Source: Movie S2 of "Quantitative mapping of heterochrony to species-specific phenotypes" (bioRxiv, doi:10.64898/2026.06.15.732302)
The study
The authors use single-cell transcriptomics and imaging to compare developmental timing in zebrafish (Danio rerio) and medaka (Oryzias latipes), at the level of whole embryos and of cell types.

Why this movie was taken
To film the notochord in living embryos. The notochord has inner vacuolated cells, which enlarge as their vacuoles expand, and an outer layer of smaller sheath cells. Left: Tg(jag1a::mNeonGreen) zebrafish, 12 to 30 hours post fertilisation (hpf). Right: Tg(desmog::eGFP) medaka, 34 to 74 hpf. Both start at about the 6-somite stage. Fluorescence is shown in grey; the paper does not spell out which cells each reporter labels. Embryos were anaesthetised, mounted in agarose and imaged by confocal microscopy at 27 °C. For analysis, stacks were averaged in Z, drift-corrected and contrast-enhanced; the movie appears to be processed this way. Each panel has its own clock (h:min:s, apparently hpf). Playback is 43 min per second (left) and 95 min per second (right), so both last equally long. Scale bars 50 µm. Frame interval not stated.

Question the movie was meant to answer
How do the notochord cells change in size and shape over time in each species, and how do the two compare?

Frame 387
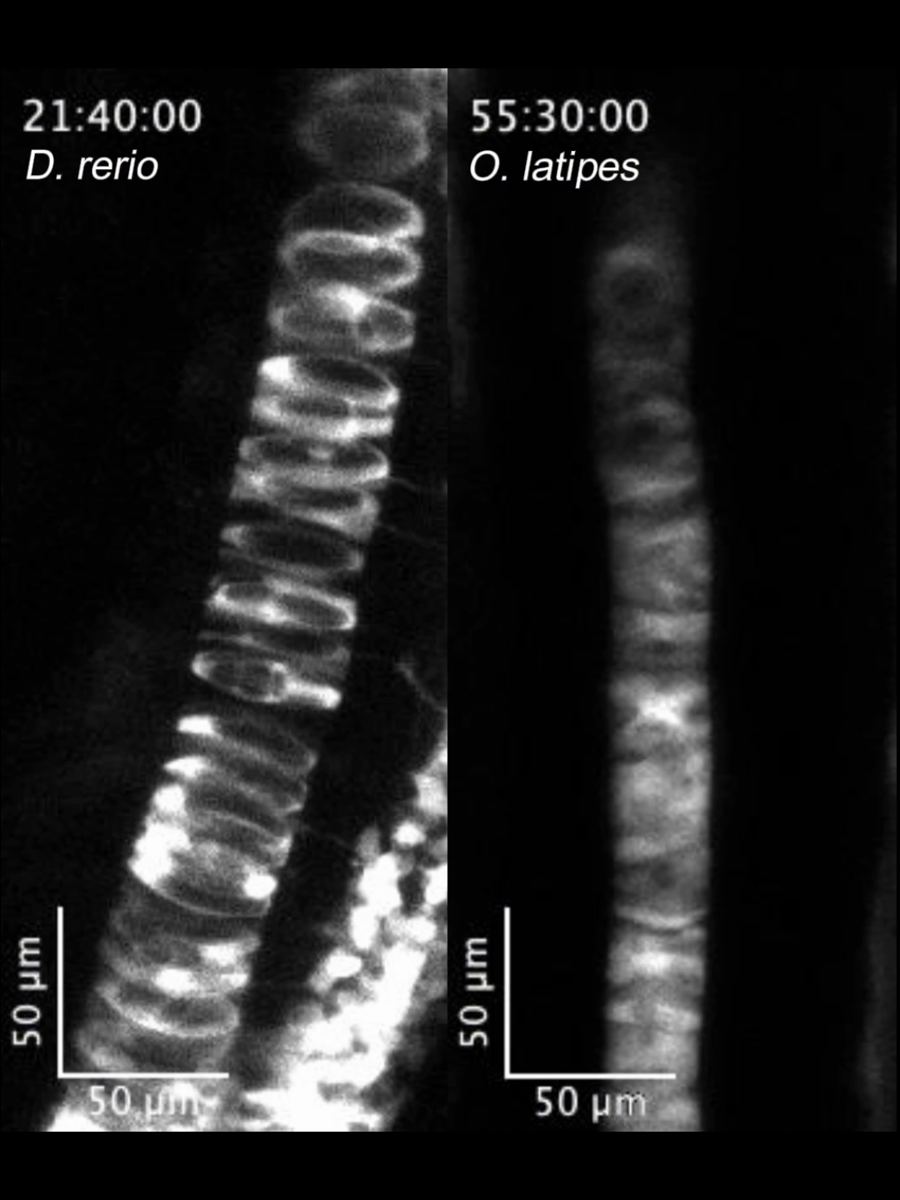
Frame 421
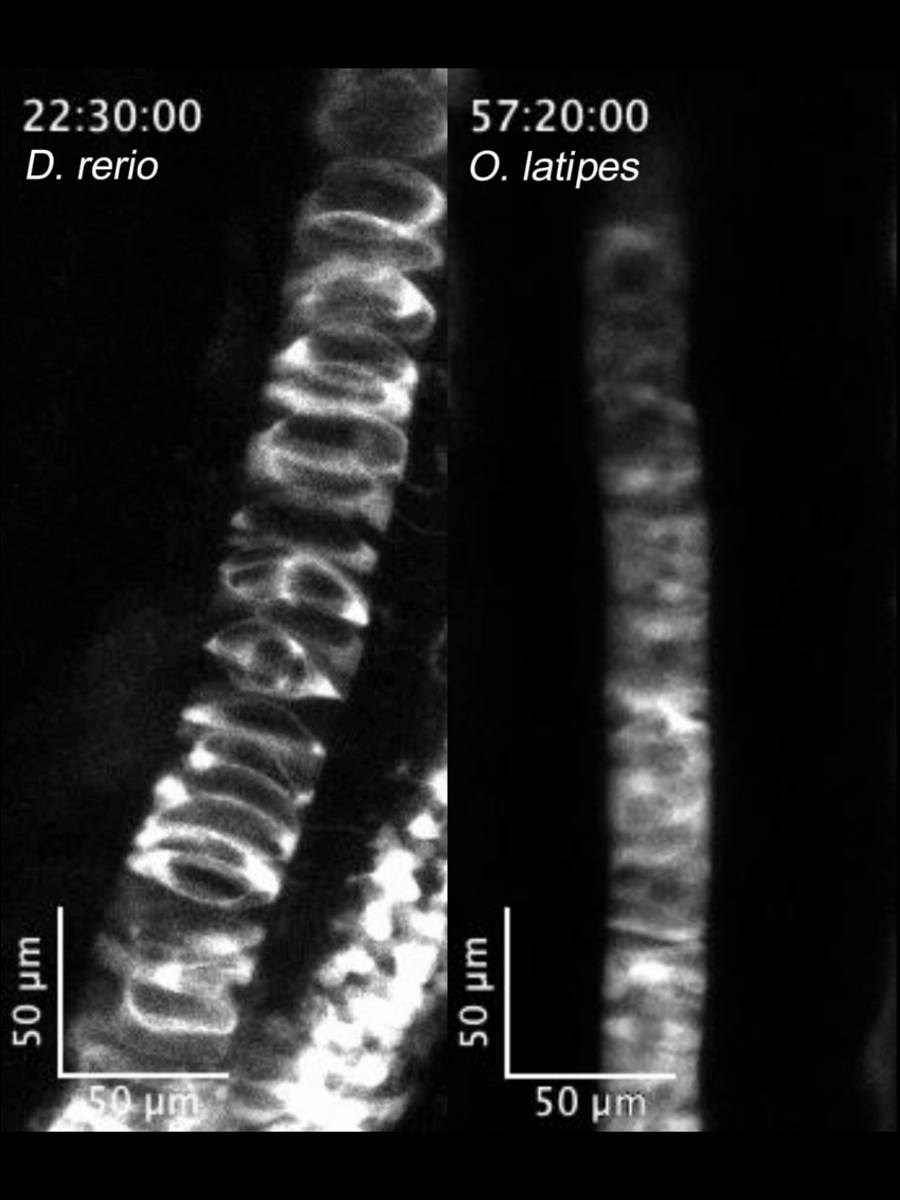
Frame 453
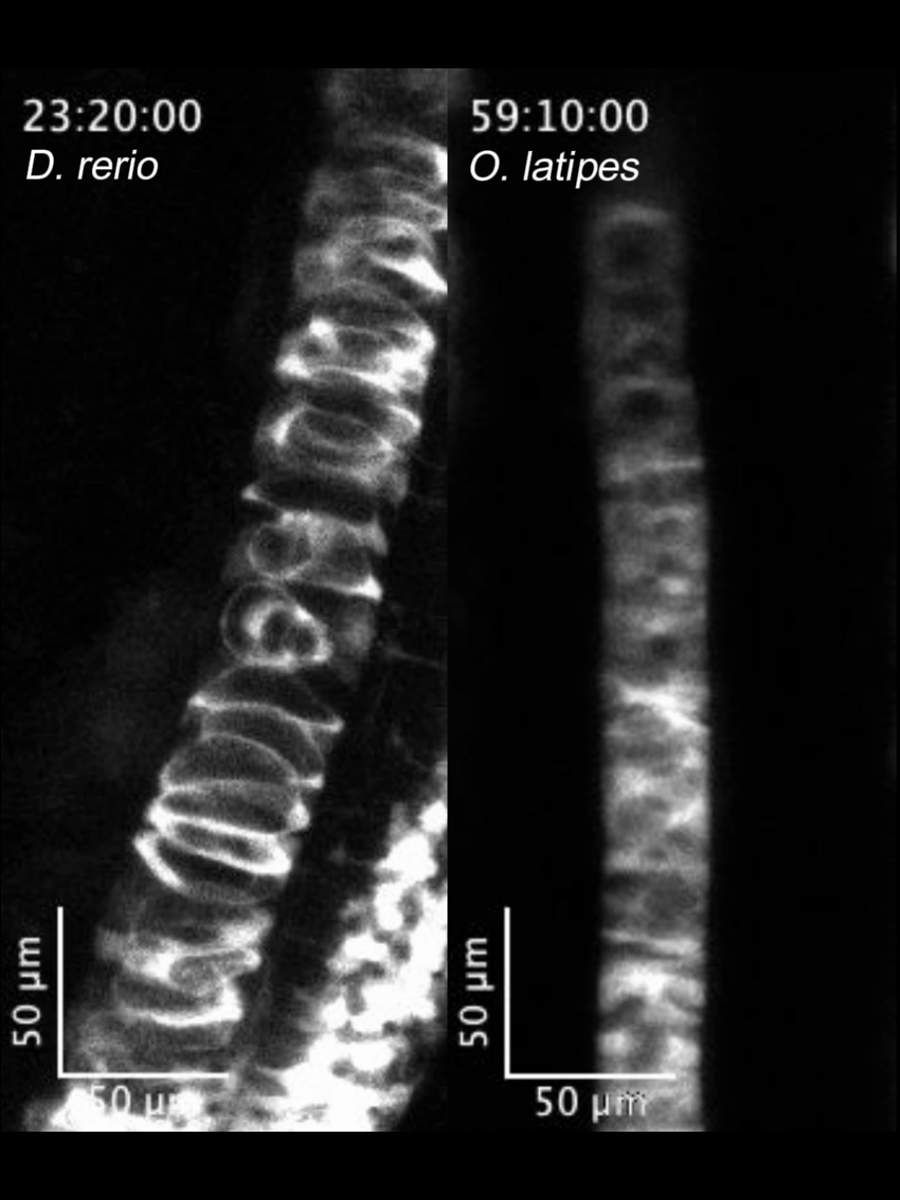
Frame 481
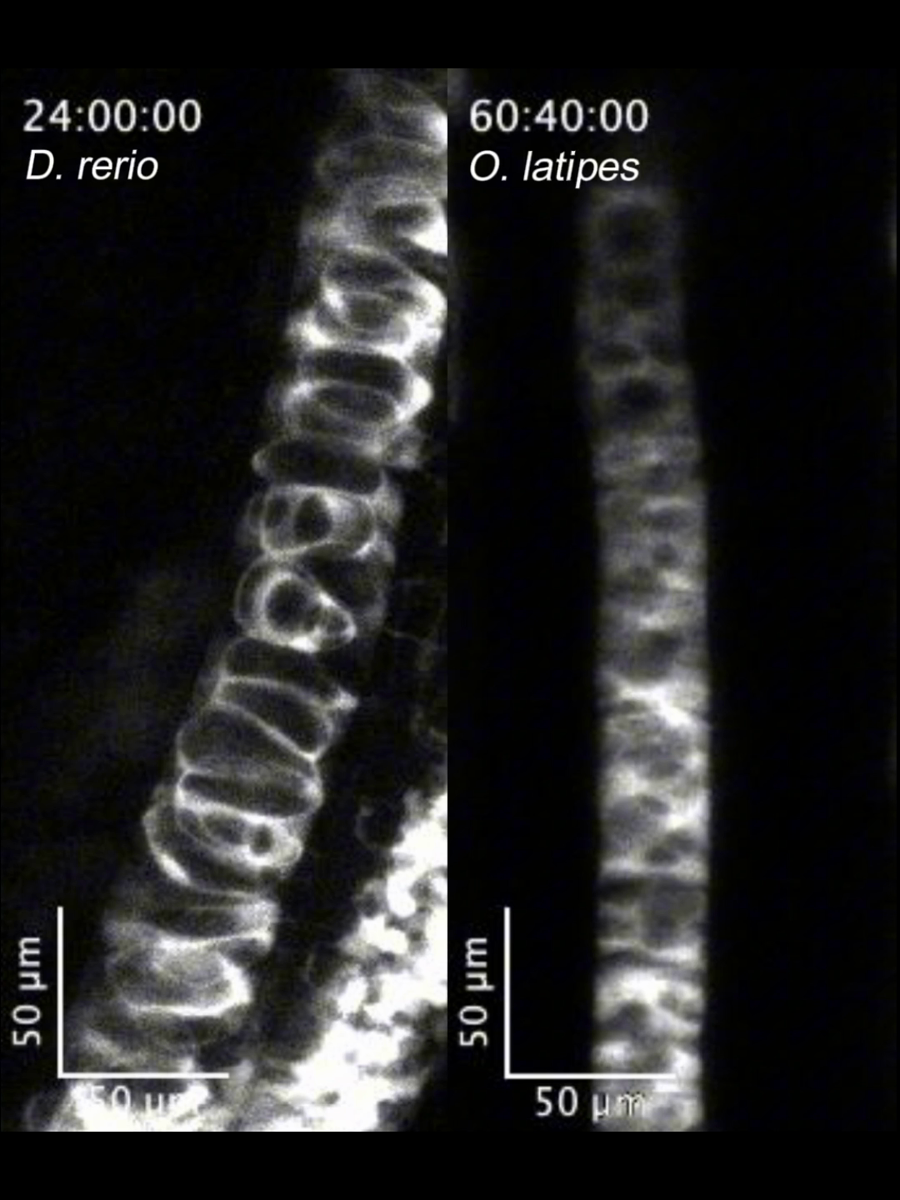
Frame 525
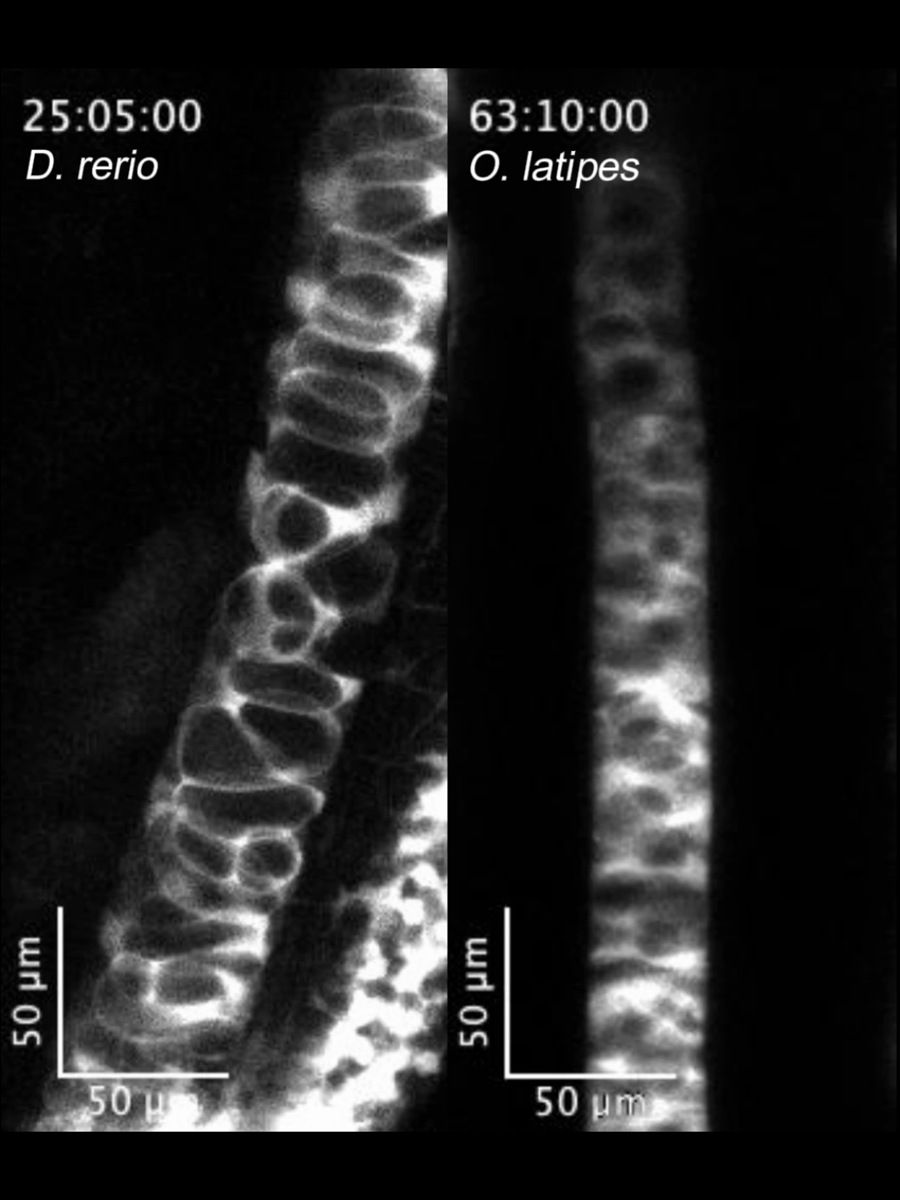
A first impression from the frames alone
Medaka rod grows greatly in volume while its visible vacuoles stay small. The medaka rod goes from about 28 to 40 µm wide and lengthens by about a third between 53 and 74 h. If its cross-section is round, that is roughly a 2.7-fold volume increase, of the same order as in zebrafish, yet the largest medaka pocket is only about 20 by 12 µm and bright cytoplasm still fills much of the rod. Vacuole inflation is the accepted main driver of notochord expansion in zebrafish. Cytoplasmic growth, cell rearrangement, many vacuoles too small to resolve, or flattening of the rod toward the viewer could contribute in medaka.

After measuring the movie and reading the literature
Medaka notochord keeps thickening while its vacuoles form
In one medaka embryo the notochord gets about 1.5 times wider and a third longer in about 20 hours, but this depth-averaged movie cannot show whether its fluid-filled vacuoles are too small to explain that growth.

What the movie cannot test comes first. It holds no depth information, no cell counts and no block of vacuole growth, so whether vacuoles are too small to explain the medaka rod's growth stays open.

The growth itself is real in this one embryo. Between about 53 and 74 hours the rod widens about 1.5-fold, from about 28 to 41.5 µm, without slowing. Bands of brighter and dimmer cells move apart by 1.35-fold along its length. If the rod is round, that is close to a threefold volume gain. Two relative thresholds agree, and rigid registration cannot stretch tissue.

The movie averages through depth. In such a view cytoplasm above and below veils each vacuole, so pockets look small and shallow. Medaka pockets bottom out at about 35% of the neighbouring signal, zebrafish pockets at 7%. A simulated rod that is 65% vacuole, averaged through its depth, gave pockets of mean 94 µm2 where the true mid-section was 243 µm2. The real rod gives about 90 µm2, but simulated rods with 35% or 50% vacuole look nearly the same. The movie neither supports nor excludes a shortfall.

Ordinary vacuole inflation remains the best guess. In tissue followed through time, summed pocket area rises 1.8-fold between frames 441 and 723. Of 26 central pockets, nine could be followed; six grew and eight deepened. Several results go the other way. Three of the nine did not clearly grow, and in an earlier tracker only one of five grew clearly. Pocket number in the same tissue roughly doubles, which may be new vacuoles becoming visible or may be cell rearrangement. Visible pockets cover only 0.42 of the final rod, hardly above the value before they formed. Some widening, 10-13%, precedes most clear pockets, as it does in stacked zebrafish cells.

The paper reports later and smaller medaka vacuolated cells but, in what I read, not rod width or volume. Its mean cell area is flat from about 64 hours, while this rod keeps thickening and its own strips show larger pockets at 82 hours. Two-dimensional outlines, size filtering or pooling of three embryos may explain the mismatch. The nearest known work shows in zebrafish that fragmenting vacuoles shrinks the cells and shortens the notochord without changing cell number.

Reopening the original stacks to measure rod, cell and vacuole volume in 3D would settle it. This is a sound but mostly expected case of a vacuolating notochord growing.

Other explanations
1) Substantial cytoplasmic or whole-cell growth beside the vacuoles (0.2). For: early widening before most clear pockets; persistent bright material; low visible pocket area. Against: haze from projection predicts the same picture; zebrafish also widens as stacked discs (34 to 42 µm, frames 171-291). 2) Cell addition, division or rearrangement (0.08). For: detected pockets in the same tissue roughly double. Against: bands spread apart and none are seen to be inserted; new vacuoles becoming resolvable would raise the count too. 3) Flattening towards the viewer (0.05). For: the third dimension is unseen. Against: the tissue also lengthens 1.35-fold, so constant volume would need depth to halve. 4) Brightness, drift or scaling artefact (0.02). Against: two relative thresholds agree; rigid-body registration cannot change scale; saturation is about 1% or less. Many vacuoles too small to resolve is a variant of the main explanation and fits the rising count.

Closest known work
Nearest: PMC7012607 (passages opened): zebrafish dstyk mutants have fragmented vacuoles, unchanged vacuolated-cell number, smaller cell volume and a shorter notochord, measured in 3D. Same: vacuole size sets notochord size. Differs: mutant zebrafish. PMC13615686 (passages opened): zebrafish notochord elongation linked to vacuolation; says one vacuole fills about 70-90% of cell volume. PMC8327291 (passages opened): vacuolating cells in a constrained rod drive elongation; says notochord volume rises in zebrafish. PMC12702678 (opened, no 'vacuol' match): medaka notochord and ER chaperones. PMC8406538 (abstract only): amphioxus notochord cell geometry. Left as new: width and stretch numbers for one medaka rod, and its continued thickening when the paper's mean cell area is flat. The medaka notochord paper the source may cite was searched for and not found in PMC.

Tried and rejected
My first draft said pocket number was roughly constant; that used a fixed window while the tissue stretched. In a window that follows the tissue the count rises, so I withdrew it. Dark-area fraction as vacuole fraction: rejected, since the almost pocket-free mosaic rod already gives 0.34-0.38 area and 0.23-0.25 deficit against 0.42 and 0.33 at the end; an uncorrected version was worse. The zebrafish control reached 0.65 and 0.58 but began at 0.44 and 0.45. Radial pocket tracking lost 3 of 8. Late zebrafish width failed where the right wall is dark. Zebrafish stretch left unmeasured because the column swings.

